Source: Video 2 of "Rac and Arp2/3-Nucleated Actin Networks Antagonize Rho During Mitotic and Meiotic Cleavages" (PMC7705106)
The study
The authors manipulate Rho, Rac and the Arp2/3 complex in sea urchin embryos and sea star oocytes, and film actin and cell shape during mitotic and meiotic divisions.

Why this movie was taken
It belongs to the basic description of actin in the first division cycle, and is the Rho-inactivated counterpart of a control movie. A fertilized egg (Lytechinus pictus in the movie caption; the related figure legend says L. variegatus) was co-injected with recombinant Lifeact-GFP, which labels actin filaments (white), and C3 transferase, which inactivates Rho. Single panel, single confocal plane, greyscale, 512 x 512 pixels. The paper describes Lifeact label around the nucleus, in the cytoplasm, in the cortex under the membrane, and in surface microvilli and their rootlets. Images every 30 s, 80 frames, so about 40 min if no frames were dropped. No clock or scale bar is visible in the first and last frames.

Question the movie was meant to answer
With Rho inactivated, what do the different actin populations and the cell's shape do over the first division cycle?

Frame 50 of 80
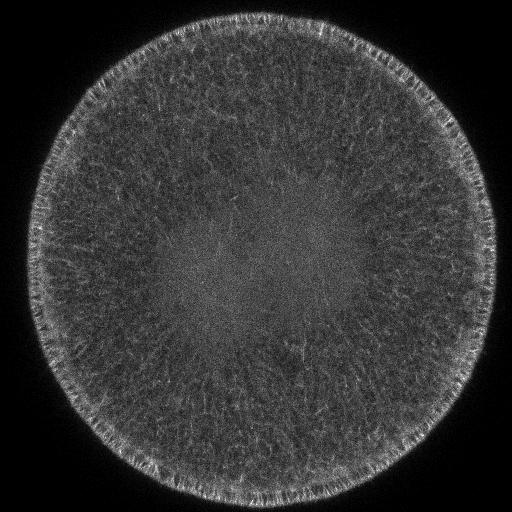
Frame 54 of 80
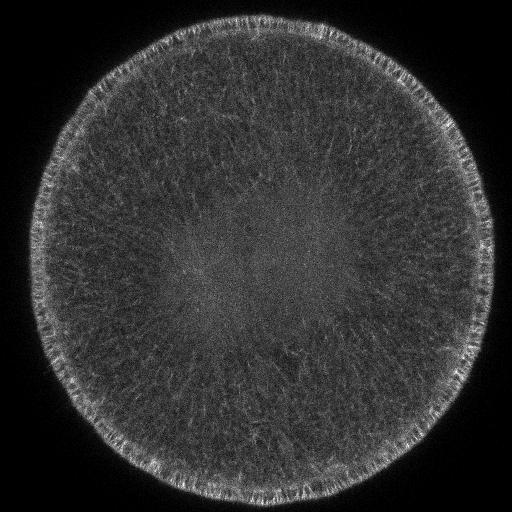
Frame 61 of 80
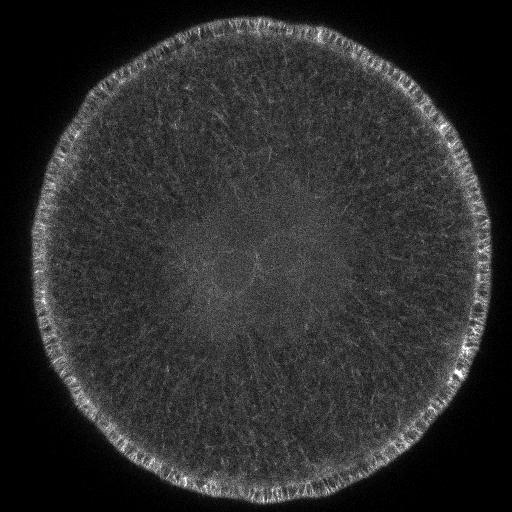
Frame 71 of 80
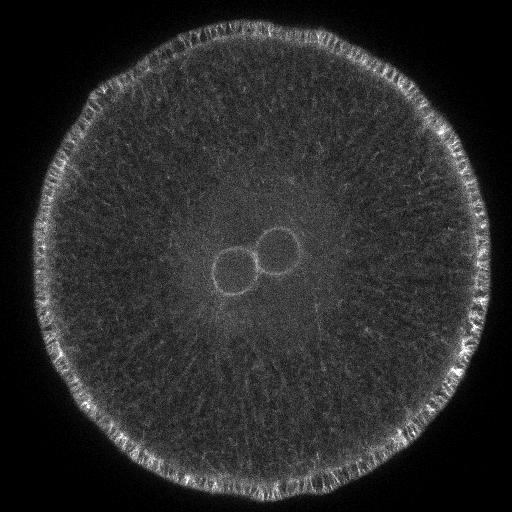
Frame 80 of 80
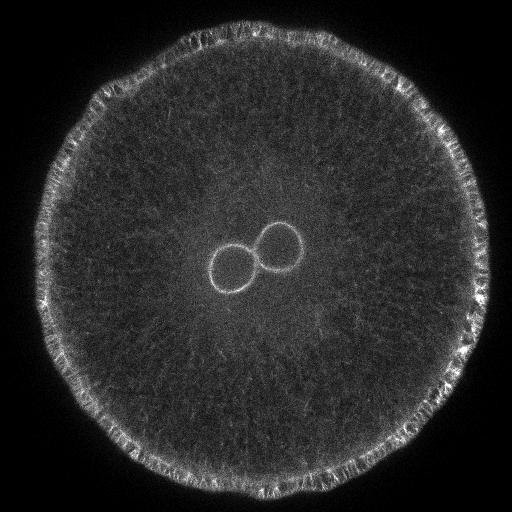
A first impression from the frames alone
Surface actin is lost at the equator when Rho cannot replace it. The frames show a basal actin band building over the polar surface while the equatorial surface gains little. Microvillar cores then dim on both equatorial sides, so cleavage failure leaves a spatial pattern rather than a uniform surface. Established knowledge: in frog eggs, Aurora B and its partners promote actin and keratin disassembly at the midplane between asters. Inference: an egg may normally send two equatorial signals, one clearing existing actin and one (Rho) building the contractile ring. C3 would then expose the clearing step that the ring usually hides. Alternatives are aster-promoted assembly at the poles, or rootlet-rich regions that already favoured those sides.

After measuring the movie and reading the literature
Equator stays actin-poor in one uncleaving egg
In the one sea urchin egg filmed with the cleavage switch Rho blocked, surface actin rebuilt over most of the egg but lagged in two patches facing the division plane, where the surface projections also dimmed; the cause was not tested.

Only one C3 egg was filmed, in one plane. Replicates, 3D, and any test of Arp2/3, Rac, centralspindlin or Aurora B in C3 eggs are missing and cannot be run here. What follows is a pattern seen once, with an inferred cause.

After anaphase a sea urchin zygote normally rebuilds its cortex and cleaves. This egg, with C3 to inactivate Rho, finished mitosis with two touching nuclei and no furrow, so its surface can be read without a contractile ring.

The pattern is real in this egg. The spindle axis comes from the daughter nuclei and agrees with the earlier aster zone. In the basal layer, equator and poles are equal in frames 28-45; from frame 47 the equator falls behind, to about three quarters of the polar level by frames 67-71. A scan of all angles finds the gap on both sides within 6 degrees of the equator.

'Lost' is only partly right. In the basal band the poles gain while the equator gains less, and its lower side partly recovers. In the outer microvillar layer there is a true fall, 24% and 39%, while poles hold. Counts do not show missing microvilli.

Evidence against a clean reading: a faint equatorial dip in the outer layer in frames 1-25, which vanished before returning; a slow earlier drift of the basal ratio; an egg slightly longer toward the equator, a deeper basal band there and late flattening on top, so stretch may contribute.

Controls do not replicate it. Control and WT Rac eggs (2 of 2) show no deficit before furrowing; the uncleaving Q61L Rac egg (1 of 1) shows none, but its surface actin is suppressed.

The paper says C3 had no overt qualitative effect on actin populations; its C3 kymographs follow the spindle axis and poles, missing the equator. The zone is visible but undiscussed in Fig 1I. The paper also shows Arp3 leaving the equator of untreated embryos and proposes that centralspindlin turns Rho on and Rac-Arp2/3 off there. So the two-signal idea is in print, with Rac rather than Aurora B; left as new is one C3 egg with an equatorial actin deficit and no ingression.

I favour equatorial Rac-Arp2/3 suppression (about 35%) over polar assembly, Aurora B, stretch or chance. Unchanged cortical thickening under CK-666 counts against it. Frog and fish Aurora B clearing is deep, and HeLa polarity is opposite.

Deciding test: Lifeact and Arp3 by angle, in 3D, in many C3 eggs, with CK-666, activated Rac, or centralspindlin or Aurora B inhibition.

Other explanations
(1) Aster-promoted assembly at the poles with no equatorial cue, about 20%. For: most basal contrast is polar gain. Against: outer signal falls 24-39% at the equator only, and the four oblique sectors gain rim excess much as poles do.
(2) Aurora B/CPC-driven disassembly (the first reader's idea), about 15%. For: frog and medaka precedent. Against: that clearing is in deep cytoplasm under an actin-rich cortex; here the layer 16-30 px deep has no equatorial deficit (0.97-1.01 after frame 50). No inhibitor test.
(3) Incomplete C3, weak furrow attempt or passive stretch diluting the signal, about 15%. For: deeper basal band, late flattening of the top outline, egg shape aligned with the axis. Against: residual Rho should add equatorial actin; the basal lag starts before the marked flattening.
(4) Optics, pre-existing pattern or chance, about 15%. For: one egg, one plane; weak outer-band equatorial dip in frames 1-25. Against: that dip disappears for frames 33-59; the basal ratio is flat at 1.00 for frames 28-45; deep rootlet-rich patches stay at fixed angles that do not explain both gaps, one of them (about 75 deg) actually lying beneath the lower gap.

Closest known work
Nearest, opened: PMC7705106 (source). Same: urchin zygote, equatorial clearing of Arp3, two-signal model. Differs: clearing measured without C3, Arp3 not actin. Left as new: an equatorial deficit of surface actin in a C3-injected egg without furrowing, 1 egg.
Opened: PMC3281004, C. elegans equatorial softening dependent on ZEN-4, attributed to Rac inactivation; no actin map, no Rho block.
Opened: PMC13640693 (2026 preprint), Aurora B clears midplane F-actin in frog extract and frog and medaka embryos; deep cytoplasm, not surface.
Opened: PMC7759381, CPC-positive zones disassemble F-actin in frog extract, citing Field et al. 2019 (original not opened); no cell surface.
Opened: PMC8490981, HeLa without centralspindlin loses POLAR actin via Aurora B; opposite polarity.
Abstract only: PMC8065111, astral microtubules inhibit polar actin assembly; also opposite.
Canman 2008 and Zhuravlev 2017 seen only as citations. My searches returned no map of surface actin by angle in a C3-treated urchin egg.

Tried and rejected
Static shading or bleaching as main cause: basal ratio flat at 1.00 in frames 28-45. Pre-existing pattern: basal and deep layers pointed elsewhere before frame 47, but the outer 1-7 px band had a weak equatorial dip in frames 1-25 that later vanished, so this is weakened, not excluded. Fixed-depth band artefact: explains part; the contrast survives peak-following. Fewer microvilli: not shown by a coarse count. Clearing of deeper cytoplasm: no deficit at 16-30 px. Pure 'loss': rejected for the basal band (mostly polar gain), kept for the outer layer. Equatorial deficit before furrowing in control or WT Rac: absent.

